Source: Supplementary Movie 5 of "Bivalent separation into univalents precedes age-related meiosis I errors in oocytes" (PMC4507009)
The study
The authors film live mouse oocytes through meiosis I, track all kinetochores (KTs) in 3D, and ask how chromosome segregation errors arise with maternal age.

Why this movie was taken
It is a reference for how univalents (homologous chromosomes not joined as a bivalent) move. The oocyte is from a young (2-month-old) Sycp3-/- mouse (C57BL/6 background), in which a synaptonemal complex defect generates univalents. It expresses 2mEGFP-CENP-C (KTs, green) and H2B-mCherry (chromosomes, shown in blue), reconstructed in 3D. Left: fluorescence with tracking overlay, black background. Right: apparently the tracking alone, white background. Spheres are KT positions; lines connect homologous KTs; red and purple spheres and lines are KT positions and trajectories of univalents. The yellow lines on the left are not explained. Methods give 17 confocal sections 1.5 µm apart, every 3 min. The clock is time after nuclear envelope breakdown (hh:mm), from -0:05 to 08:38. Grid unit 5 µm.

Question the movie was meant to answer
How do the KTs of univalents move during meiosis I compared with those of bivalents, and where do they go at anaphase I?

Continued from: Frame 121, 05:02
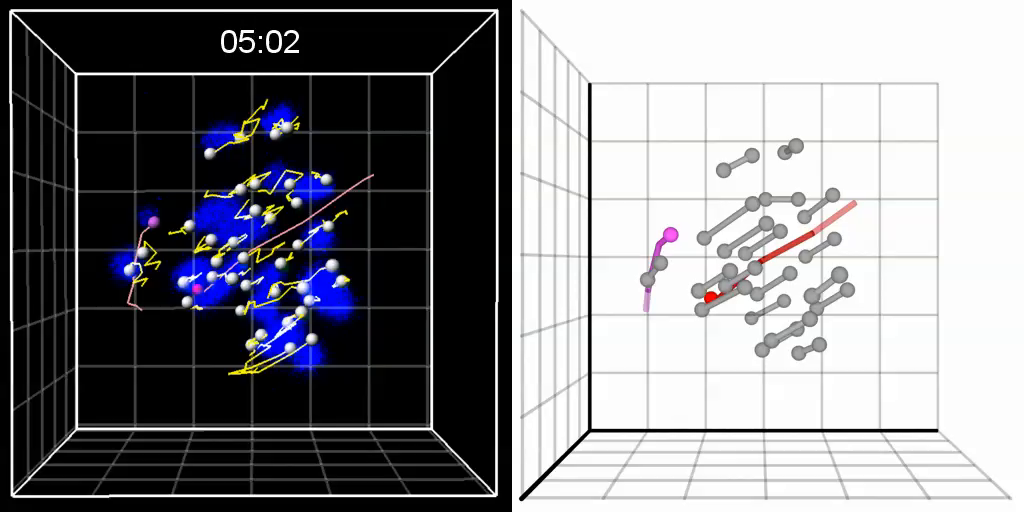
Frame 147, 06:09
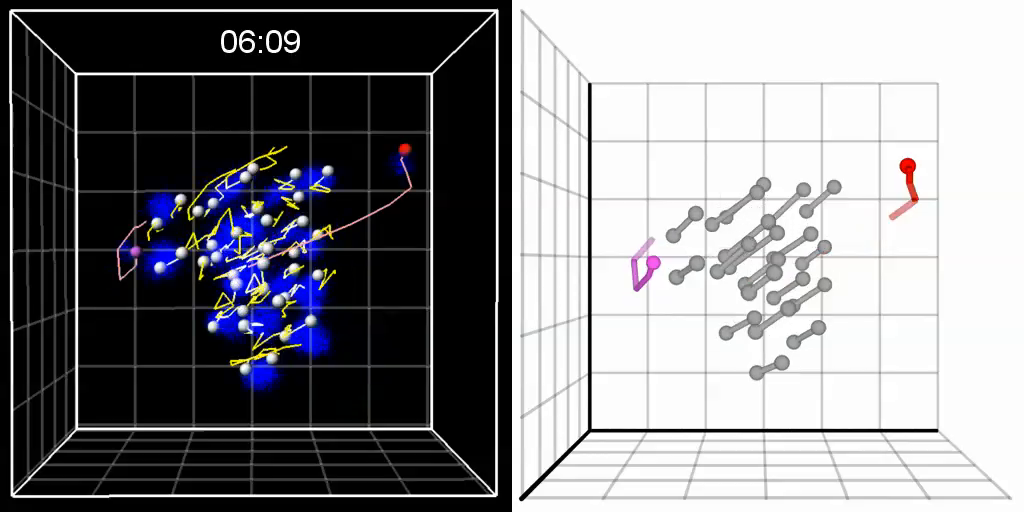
The oocyte's right-flank univalent now shuttles repeatedly between its own spindle end and the plate's far margin, while its bivalents settle into a more compact, parallel plate. By 05:12 this univalent has run back about 16 µm along the axis, at up to nearly 3 µm/min, chromatin trailing its kinetochore. At 05:25 its chromatin lies outward of the kinetochore, which has begun to turn inward; by 05:35 the univalent has recrossed. It lingers for about 20 minutes between mid-spindle and the far margin, never clearing the bivalents on that side, then is back on its original side by 05:59 and farther out at 06:09. Each run probably reflects loss of a tensionless attachment and capture by the other pole, although it is held far from the plate on one side only.

The other univalent also wanders: it follows the plate's flank toward mid-spindle by 05:30, then retreats about 8 µm to its own end by 06:01, without crossing. The two are now about 24 µm apart, so the 05:02 arrangement was temporary.

By 05:59 most bivalent links run parallel, consistent with widespread biorientation. Some bivalents still make excursions, and two sit outside the plate near the second univalent at 06:09, so congression remains incomplete.

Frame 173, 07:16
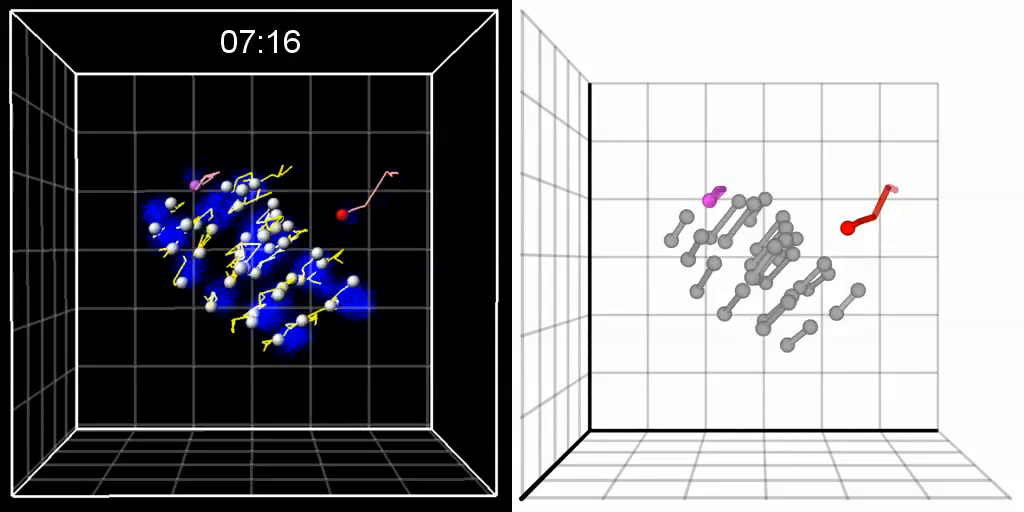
The oocyte's bivalents now hold a compact, mostly parallel plate while both univalents keep moving, so instability is not peculiar to one of them. The univalent that had stayed at its end runs about 15 µm along the plate's flank by 06:19, joining its homologue on the far side of the plate. It then shuttles between there and plate level, and at 07:16 sits beside the plate's edge. Its earlier stay was therefore a pause, not a stable attachment.

The other univalent reaches the plate after 06:42, turns back without crossing, is well outside by 07:05 and heads in again by 07:16, kinetochore leading. Repeated attachment loss and recapture probably drives these reversals.

The two outlying bivalents rejoin the plate by 06:19. The plate tilts as a unit, suggesting spindle rotation, and bivalents displaced at 06:42 return. Homologous kinetochores remain linked, probably under balanced tension, so anaphase has not begun; the univalents' fate is still open.

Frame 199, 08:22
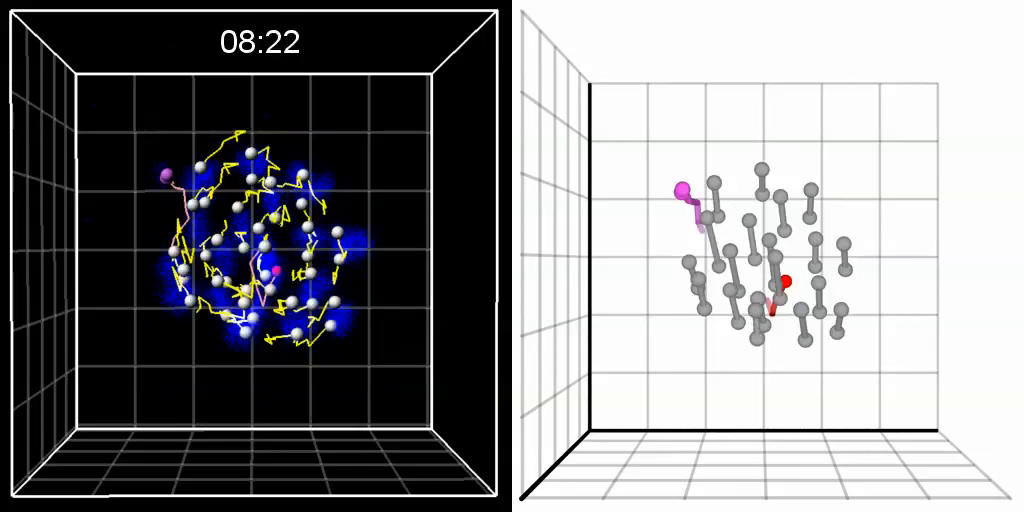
The oocyte's univalents keep shuttling while its bivalents stay joined, so anaphase is still not evident. The former right-flank univalent abandons its inward run and lies about 8 µm farther out by 07:26. Its homologue first enters the plate's margin, then reaches the same side of the plate by 07:39, roughly 9 µm away. They stay apart there, so being near one pole does not hold them together. Both return by about 08:00. One then runs right through the plate, reaching the level of the opposite-side kinetochores by 08:15, and turns back among the central bivalents by 08:22. The other reaches the plate edge, then moves back to the level of the neighbouring bivalent's upper kinetochore, where its single kinetochore position becomes two overlapping ones by 08:20–08:22. Its sister kinetochores may therefore be starting to act separately.

The plate turns as a whole and opens into a ring after 08:12, probably because the spindle tilts toward the line of sight, so the univalents' poleward positions are now harder to judge. One bivalent strays outward around 07:39 and returns by 07:59. Homologous kinetochore links remain parallel without general lengthening, suggesting that cohesion still holds bivalents under balanced tension.

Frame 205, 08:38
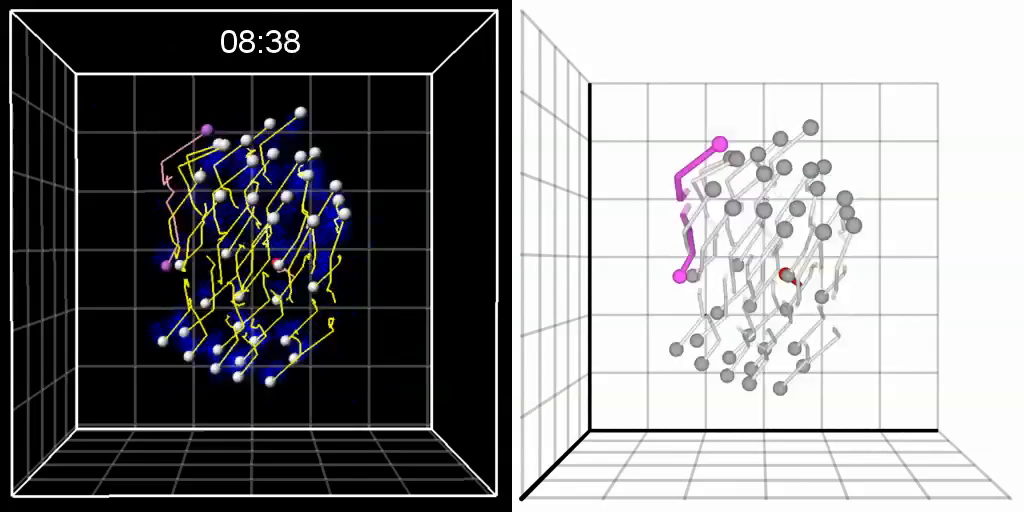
The oocyte enters anaphase I, and its two univalents behave differently: one splits its sister chromatids, while the other has not split by the last frame. The marginal univalent's two kinetochores, still overlapping at 08:25, are about 1 µm apart by 08:27, lined up parallel to neighbouring bivalent links. They part slowly to about 3 µm by 08:32, then reach about 7 µm at 08:35 and 12 µm at 08:38, joining the opposing movements: one ends at the outer edge of one group, the other beside a kinetochore on the near rim of the other. Its sisters were probably captured by opposite poles, and weakened centromeric cohesion then gave way, a premature separation.

Bivalent links lengthen around 08:27–08:30 and are no longer drawn from 08:32, and by 08:38 homologous kinetochores and chromatin form two separating groups. Separase cleavage of arm cohesin probably triggers this.

The central univalent remains a single focus and moves only 1–2 µm while its neighbours move 4 µm or so; with the spindle tilted and another kinetochore overlapping it, its destination is unclear. It could still split after the recording ends. If it goes intact to one pole, the two cells would receive three and one chromatids of this chromosome instead of two each.

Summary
This oocyte builds a spindle, attaches chromosomes through their kinetochores, and corrects attachments until homologues pull against each other. After envelope breakdown its chromatin shell collapses, and by 01:11 separate chromosomes surround a shared centre with CENP-C foci facing inward, probably around a growing microtubule ball. Tracking from 02:28 reveals two univalents, probably homologues, mingling with bivalents whose links point in many directions. From about 04:06 most bivalents progressively share an axis, and by 05:59 they form a parallel plate, though some stray and return. Opposing pull on linked homologues probably stabilises them. The univalents, lacking a partner, travel far out from the plate, pause and reverse. One runs about 15 µm through the plate at 04:52–05:02; the other makes a similar run along its flank by 06:19. Around 08:27–08:32 bivalent links lengthen and disappear as homologues separate. One univalent, already showing two kinetochores at 08:22, splits its sisters, while the other remains a single focus to the end. Microtubules are unlabelled, so the attachment states are inferred.

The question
The movie answers the movement half clearly and the anaphase half partly. Early on (02:28–03:30), univalents move much like bivalents. Once the spindle axis appears, bivalents mostly stay near the plate with short excursions, whereas univalents make long runs along the axis and cross or pass the plate (04:52–06:19, 06:37–08:22). The right-flank univalent is held far out on one side only, about 15 µm from the plate's centre, and reaches just the plate's margin on the other. Univalents of other mouse oocytes, lacking MLH1, also move from one end of the spindle to the other (PMC3898714). At anaphase, one univalent's sister kinetochores separate, from about 3 µm at 08:32 to 12 µm at 08:38, in opposite directions, and each ends beside kinetochores of a different group. The other univalent stays single near the middle in projection; its destination is unresolved because the movie stops. One oocyte with two univalents cannot give frequencies.

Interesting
First, anaphase starts about 12 minutes after one univalent has run right through the plate (08:15) and turned back. Rare chromosomes without crossovers are known not to block meiosis I, whereas a full set of univalents arrests it through the checkpoint (PMC3898714). Two univalents may be too few, or both may have been attached by then. The timing is clear, the cause uncertain. Imaging Mad2 on tracked univalents, with and without checkpoint inhibition, would test this.

Second, the splitting univalent shows two kinetochores by 08:20–08:22, before bivalents lengthen (08:27–08:30), and they separate parallel to the bivalent links. Sister biorientation may have preceded cohesin cleavage, or centromeric protection may have been weak. In human oocytes most univalents align with sister kinetochores bioriented (PMC4755749). I am moderately sure of the order, given 3-minute sampling. Faster imaging with labelled microtubules and shugoshin would separate these.

Third, long runs reach 2–3 µm/min, sometimes with chromatin trailing the kinetochore, and begin after bipolar alignment appears. This suggests that a bipolar spindle enables capture by alternating poles. The runs are clear, the mechanism speculative. Inhibiting Aurora B/C, dynein or CENP-E separately while tracking runs, or keeping spindles monopolar with a kinesin-5 inhibitor, would test it.

